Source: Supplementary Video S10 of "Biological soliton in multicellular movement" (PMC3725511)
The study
The authors film starving Dictyostelium amoebae of KI-5, a mutant lacking chemotaxis that does not aggregate in the wild-type way. They study a multicellular structure formed by these cells and test what it depends on.

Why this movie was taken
It follows individual cells in and around one such structure. The cells are KI-5 transformed with a vector expressing monomeric red fluorescent protein (RFP), which marks the cells themselves and is not a signalling reporter. Brightness differs between cells; the paper refers to highly RFP-expressing cells. This is the fluorescence recording, shown as a single greyscale panel with black side borders; Video S9 is the phase-contrast counterpart. Recorded over 3 h and compressed to 15 s, so about 24 s of real time per frame if the 453 frames are evenly spaced. No clock or scale bar is seen in the first and last frames, and no scale is stated.

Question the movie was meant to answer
How do individual labelled cells move relative to the multicellular structure, and does its cell membership stay the same or change over time?

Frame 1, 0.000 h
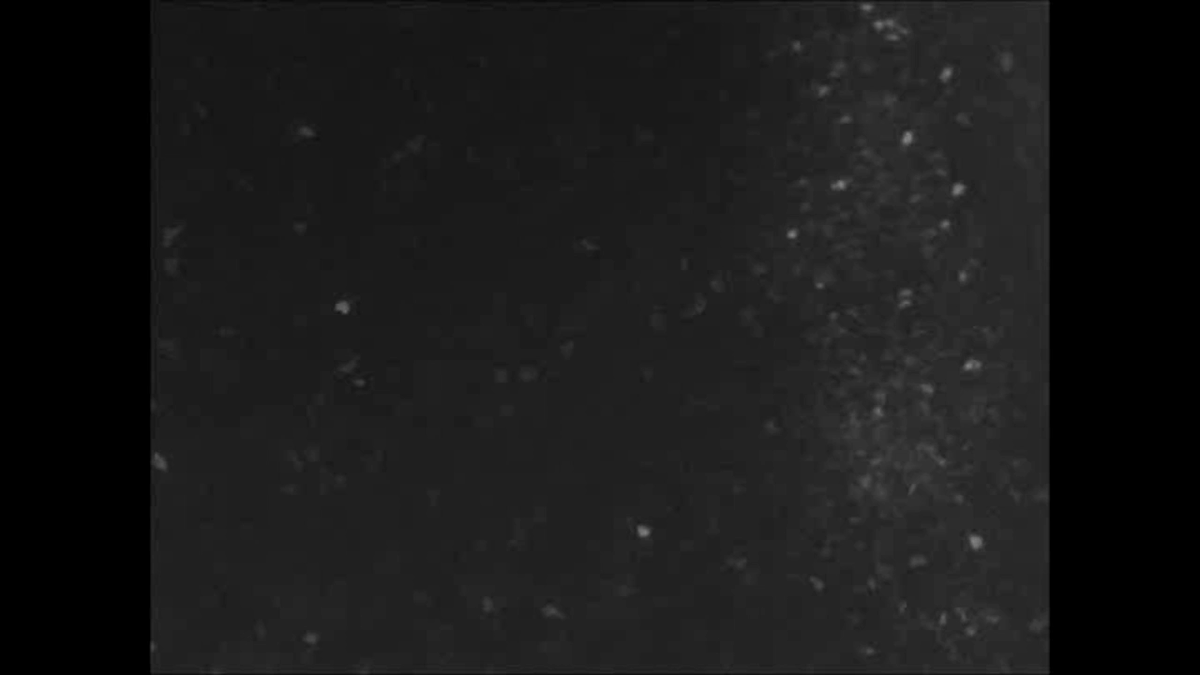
Starving Dictyostelium amoebae are gathered here into a dense band, with far fewer labelled cells on the ground beside it. In wild-type Dictyostelium, starvation switches cells from feeding to cooperation: they relay pulses of secreted cAMP, sense them through surface receptors, crawl up the gradient by actin-driven protrusion and adhere into streams and mounds. KI-5 cells lack chemotaxis, so this band probably depends on more local cues, such as contact and adhesion between neighbours, although a still image cannot test that.

RFP marks the cells themselves, and its uneven expression makes a few bright individuals usable as tracers among dimmer neighbours. Those tracers can separate two possibilities: a band that keeps the same cells, as a cohesive group would, or one that keeps its form while cells join and leave, as a wave of cell density would.

At the start, the band is crowded with mostly dim cells and about a dozen bright ones, spread through its width and along its margins. Outside it, labelled cells are scattered without streams or an obvious centre, but that ground is not empty: in the phase-contrast counterpart it is covered by irregular clusters of amoebae with gaps between them. A labelled cell that looks isolated here therefore usually has unlabelled neighbours. Neither the band's motion nor its turnover can be judged yet.

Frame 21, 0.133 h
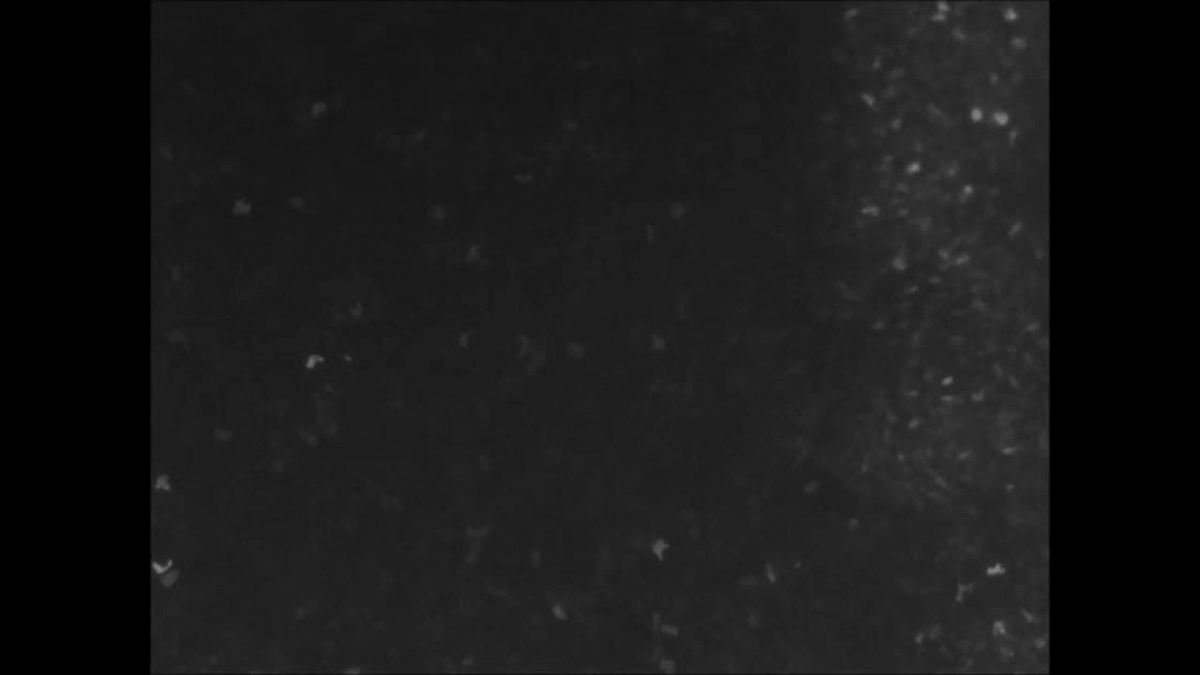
The amoebae in the band are travelling together toward its outer side, away from the ground with few labelled cells, so the structure moves because its cells crawl, at least over these eight minutes. Several bright tracers, including ones at the trailing margin, advance by about the same distance as that margin and stay in it. The cells still jostle: two bright neighbours started well apart and now lie almost side by side, so the group behaves more like a crowd with a shared heading than a rigid sheet.

Stage drift would carry every cell along, but labelled cells outside the band go their own ways: one hardly moves, while others crawl in different directions. A bright cell beyond the dense band's end also barely advances, so membership may matter to direction. Without chemotaxis, that shared heading probably comes from contact between neighbours, with actin protrusion supplying the force, though neither is visible here. Tracer retention over minutes cannot exclude slower turnover through cells joining and leaving.

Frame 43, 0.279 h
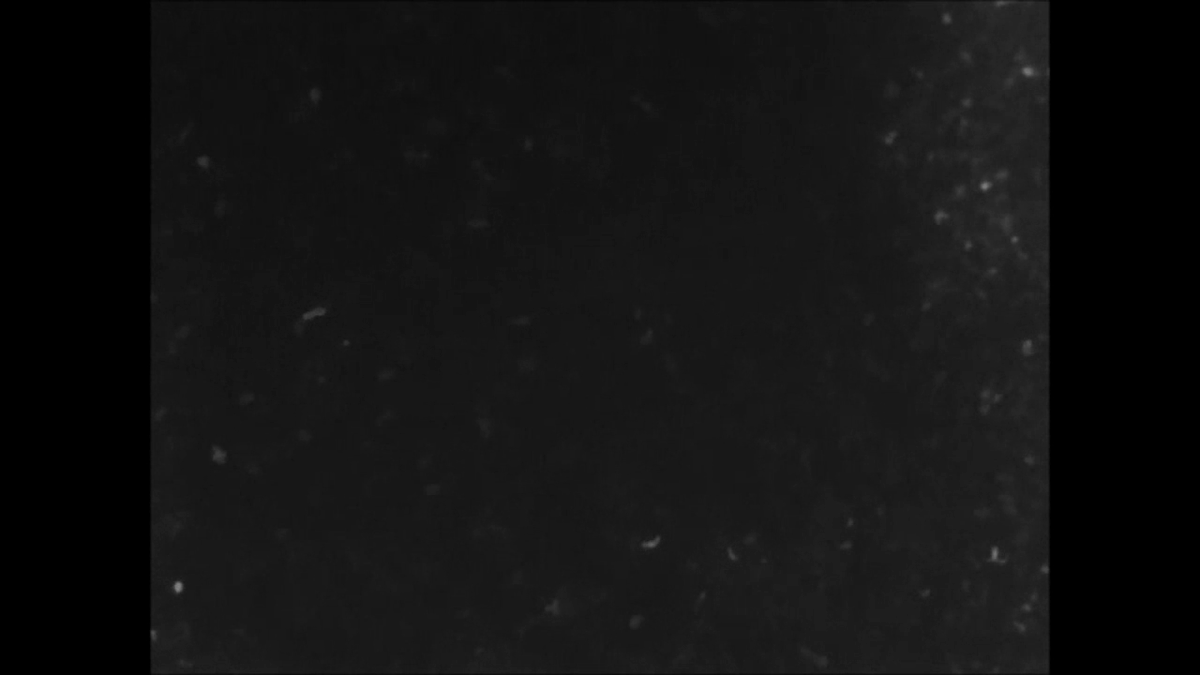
The band keeps crawling away from the ground behind it, and much of it has now left the field, so the loss of labelled cells here mostly reflects export, helped by a general dimming of the signal, rather than dispersal or death. Several tracers inside it, including a formerly adjacent pair, kept a common heading and advanced with the margin. One bright cell at the rear covered only about a third of the distance of its faster bandmates and now sits at the trailing fringe. Retention is therefore not equal for every cell: this one may be about to drop out, though no clear departure is visible yet.

Some cells outside the band crawled nearly as far as band cells but in differing directions, while others barely moved, including the bright one beyond the band's end. Membership thus seems to align movement more than simply switch it on. Contact with moving neighbours probably maintains that alignment; a cell whose contacts at the rear become fewer or less well oriented would be expected to stray, but contacts are not resolved here.

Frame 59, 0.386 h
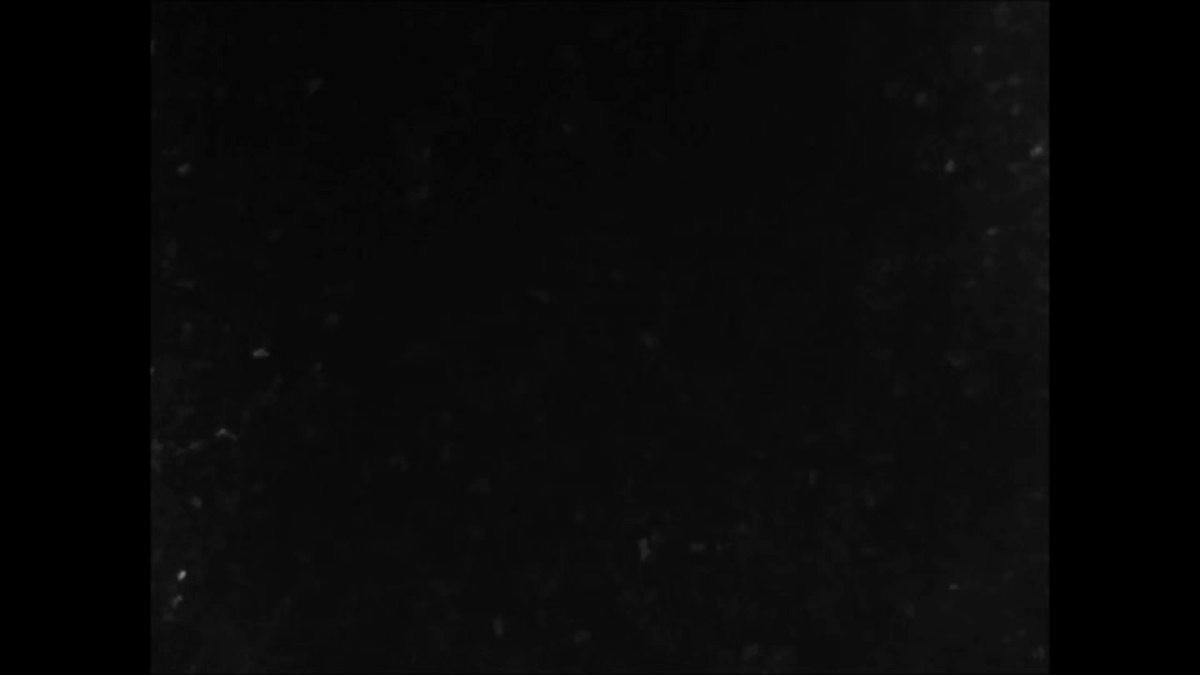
The band appears to be shedding cells at its rear as it crawls out of the field. Two bright tracers at its trailing side stop keeping pace: the straggler noted earlier and a cell just ahead of it advance at first, then turn and crawl mostly along the margin. A bandmate a little deeper keeps advancing, and its distance from the second cell grows by more than half. Both laggards still move, so they have probably lost the shared heading rather than motility, as expected if alignment needs continued, well-oriented contact with neighbours. The whole recording darkens sharply over this period, so dim neighbours may be hidden and cell loss cannot be counted.

Outside the band, an elongated amoeba crawls opposite to it, while others wander or barely shift. More labelled cells appear at the far side, behind the departing band. They could be a second group arriving or scattered wanderers; a common heading is not yet evident among the labelled cells.

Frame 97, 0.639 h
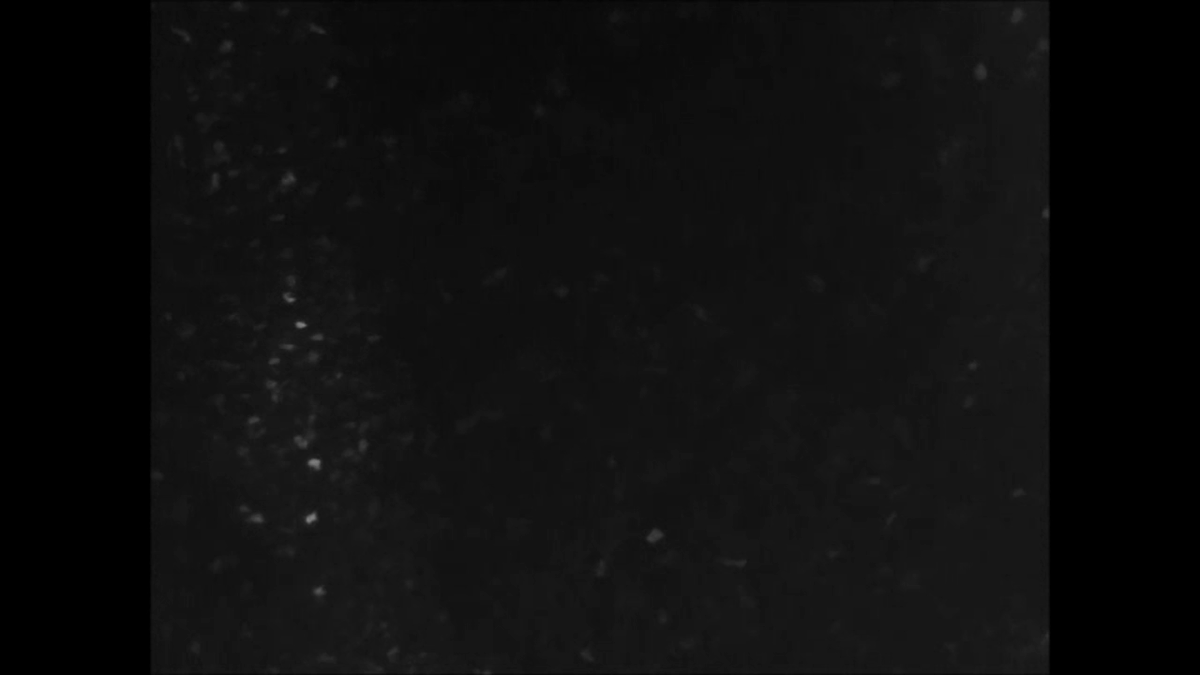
The labelled cells behind the departing band turn out to be a second band, which crawls across the field in the same direction as the first. Two bright tracers near one end enter and advance on nearly parallel paths, while a bright amoeba well ahead barely shifts, so stage drift cannot explain the advance.

This band appears to recruit cells as it comes. One bright cell just ahead of it first crawls toward it, pauses as the crowd reaches it, then reverses and travels with the tracers. Contact with oncoming neighbours probably repolarised its actin front; a chance turn remains possible for one cell. In later work on this strain, contact-following locomotion, where one cell's front tracks another's rear, was weakened by loss of the adhesion protein TgrB1 (PMC7213982).

Only scattered labelled cells remain where the first band exited, including what looks like one of its laggards. Gain at the front and loss behind now suggest turnover within a moving form.

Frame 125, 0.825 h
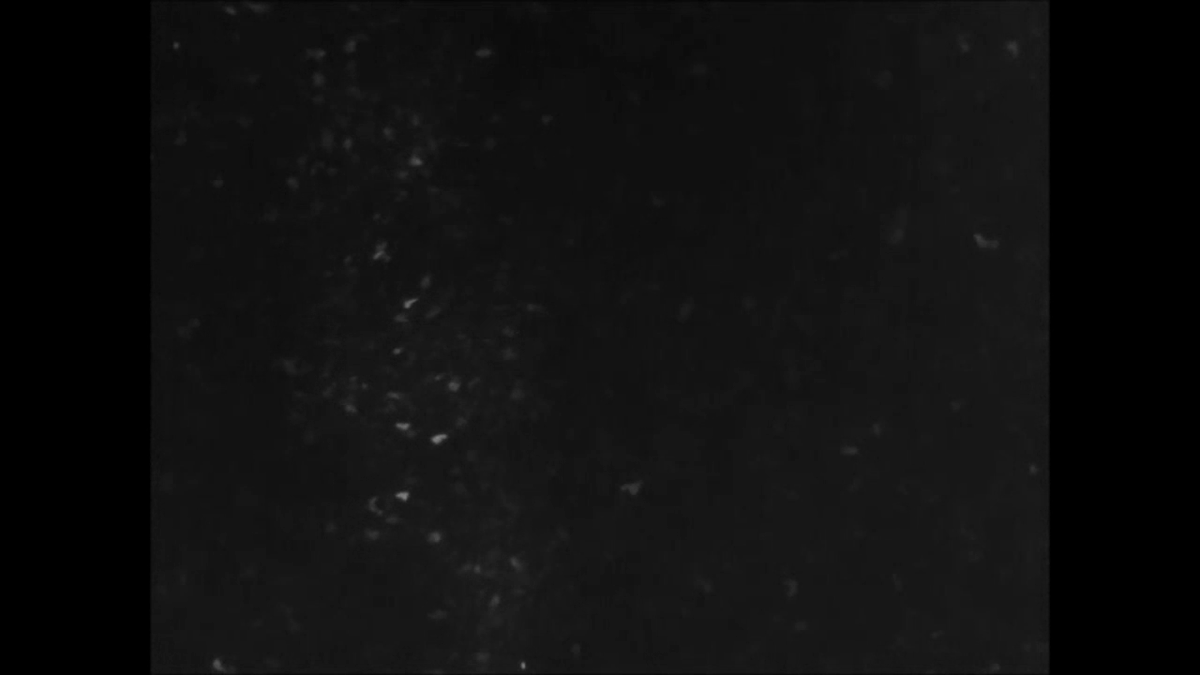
The second band moves forward somewhat faster than the average cell inside it, so its members slip rearward even while they share its heading. Only a few scattered labelled cells lie behind its rear, which makes the structure a travelling band of limited width rather than the advancing edge of a labelled crowd.

Speeds differ between members. Of two bright tracers almost level at the start, one keeps up with the band; the other covers only about three quarters of its distance and falls behind. A dimmer cell following this slower one closes roughly half the gap. At the trailing side, a dim cell crawls forward with the crowd for about five minutes, then stalls and is left behind as the rear passes. Turnover therefore continues: a front that outruns the typical cell takes in cells ahead, while slow or stalled ones are released behind. Later work on this strain also found bands propagating faster than their cells migrate (PMC7213982). Uneven protrusion and changing contacts probably set the individual speeds.

The bright amoeba ahead drifts slightly toward the band; the front has not yet reached it, so whether it will be recruited remains open.

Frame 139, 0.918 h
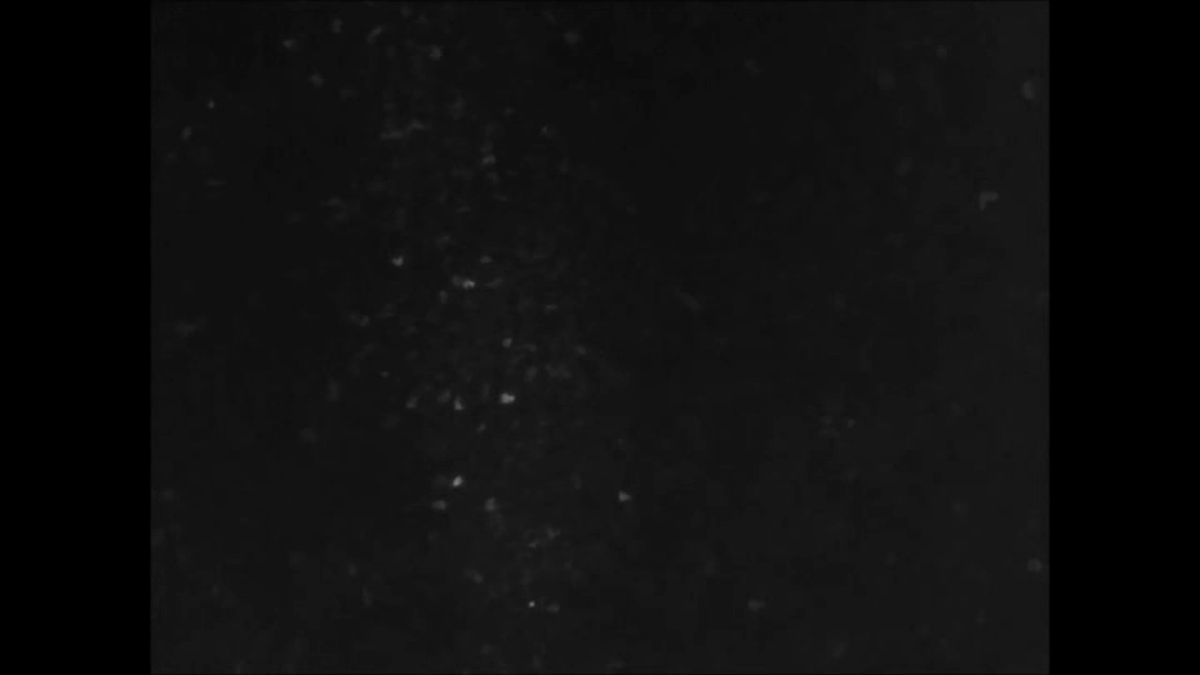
The second band continues to advance as an aligned crowd, while one of its cells loses ground enough to be a candidate for shedding at its rear. Most bright tracers, from the middle of the band to one end, move steadily forward, with headings spread over a few tens of degrees. One bright cell near the trailing side instead crawls mainly along the band, then turns forward late. It makes only about a third of the forward progress of a nearby tracer, so it has kept its motility but briefly lost the common direction. Its turn back suggests realignment is possible, probably through renewed contact with neighbours.

At the band's opposite end, a small bright cell crawls almost parallel to the margin, so alignment may be weaker there.

The bright amoeba ahead changes shape but hardly moves as the front closes in. It has not been recruited, and its lack of response gives no sign yet of long-range attraction, consistent with a contact-based cue.

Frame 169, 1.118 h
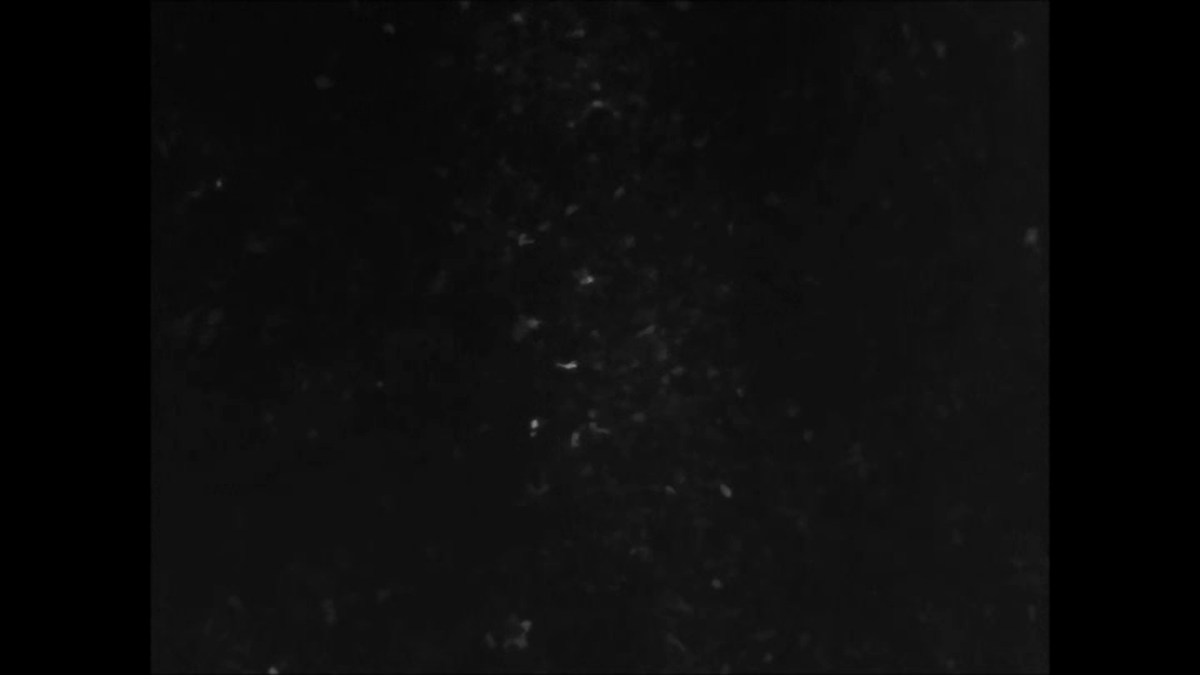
The second band appears to recruit at its front while losing ground within. The bright amoeba ahead, nearly stationary until the crowd reached it, starts crawling in the band's direction within minutes. It then matches the pace of steady tracers deeper inside and now travels at the leading margin. This second apparent recruitment, starting only on arrival, strengthens the case for a contact cue, which probably repolarises the cell's actin front; contact itself is unresolved, and a very short-range signal remains possible.

Inside, one of the brightest tracers advances for about six minutes, then stalls and slips back slightly before resuming. It covers only about half the distance of a steadier bandmate, which overtakes it. Another bright cell veers along the band and ends at the trailing margin, so cells are drifting rearward relative to the moving form. A tiny labelled body, cell or debris, stays put as the rear passes, and scattered cells remain behind. Neither slow tracer has left yet.

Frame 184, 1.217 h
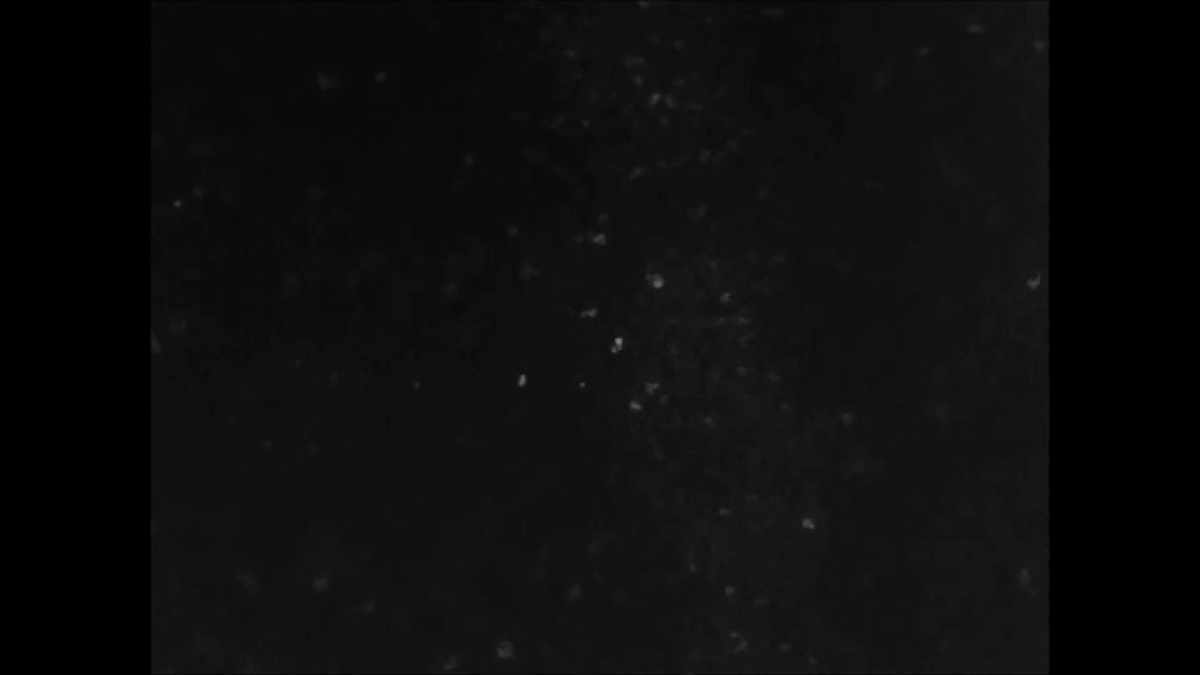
The second band has now clearly lost a bright member. A bright cell at its trailing margin crawls mainly along the margin and slightly backward, while steady bandmates advance. After about six minutes it sits behind the band, still motile, with a widening gap. This strengthens the earlier reading that a cell can drop out by losing the shared heading rather than the ability to crawl. The ground it is left on is not bare, since the phase-contrast counterpart shows clusters of unlabelled amoebae behind the rear. It has therefore probably lost aligned neighbours rather than all neighbours.

Another of the brightest tracers may follow: it advances for about four minutes, then stalls, bends and turns along the band, ending near the rear. Several others keep steady forward paths, including the cell at the leading margin, probably the recent recruit, so recruitment appears to last. Together with that recruit, this departure shows the band moving on while its membership changes.

A tiny labelled body beside the departing cell instead travels forward, perhaps carried by a dim bandmate.

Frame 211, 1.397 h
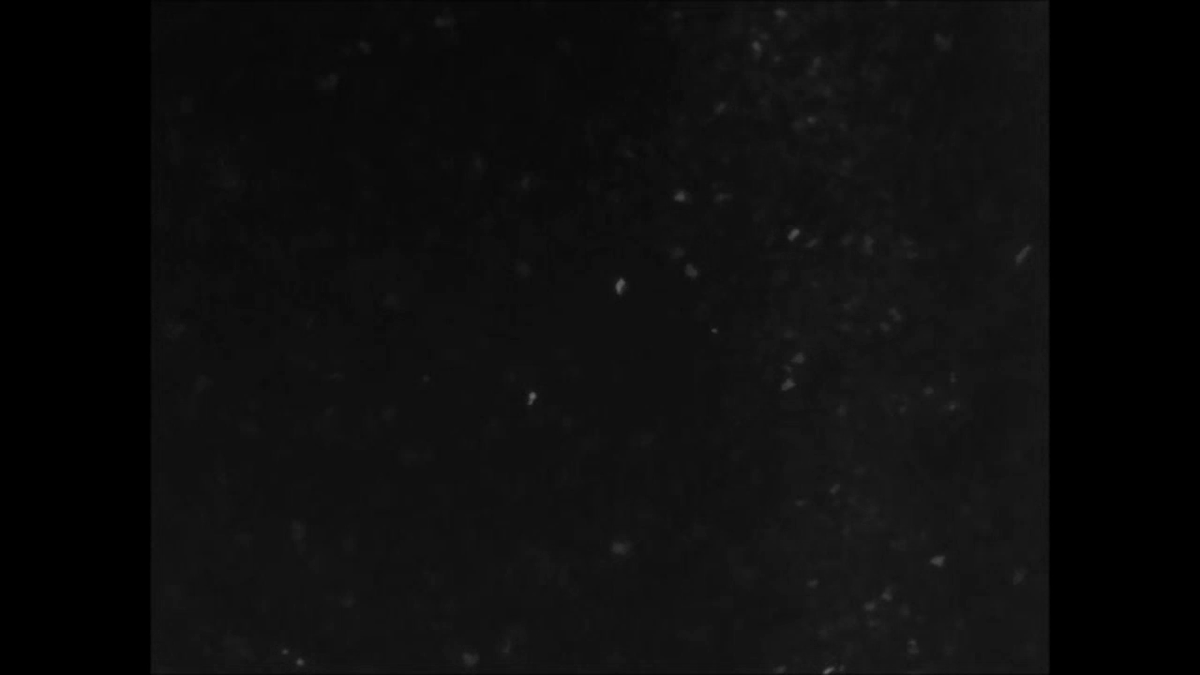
The second band loses another member while its core keeps crawling forward. The bright tracer flagged as a possible leaver crawls first along the rear margin, makes a short late advance, then turns back. After about eleven minutes its forward progress is nearly nil, and the band has moved on without it. The earlier leaver also changes direction but barely travels, so neither has resumed the shared heading.

A dimmer cell that began behind this tracer comes alongside, passes it and continues with the band's rear fringe. Their brief closeness did not redirect the laggard for long. Unlabelled amoebae also surround the ground where the leavers sit, as the phase-contrast counterpart shows, so having neighbours is probably not enough; alignment may need sustained contact with cells that are themselves aligned. Contact itself is unresolved here.

Deeper tracers advance on nearly parallel paths and keep up with the band, and the recruit at the leading margin matches their pace, so its recruitment is holding. The tiny labelled body trails the band at similar speed, either as a small cell or as a passenger. Ahead, an amoeba elongates but shifts only a little before the front arrives.

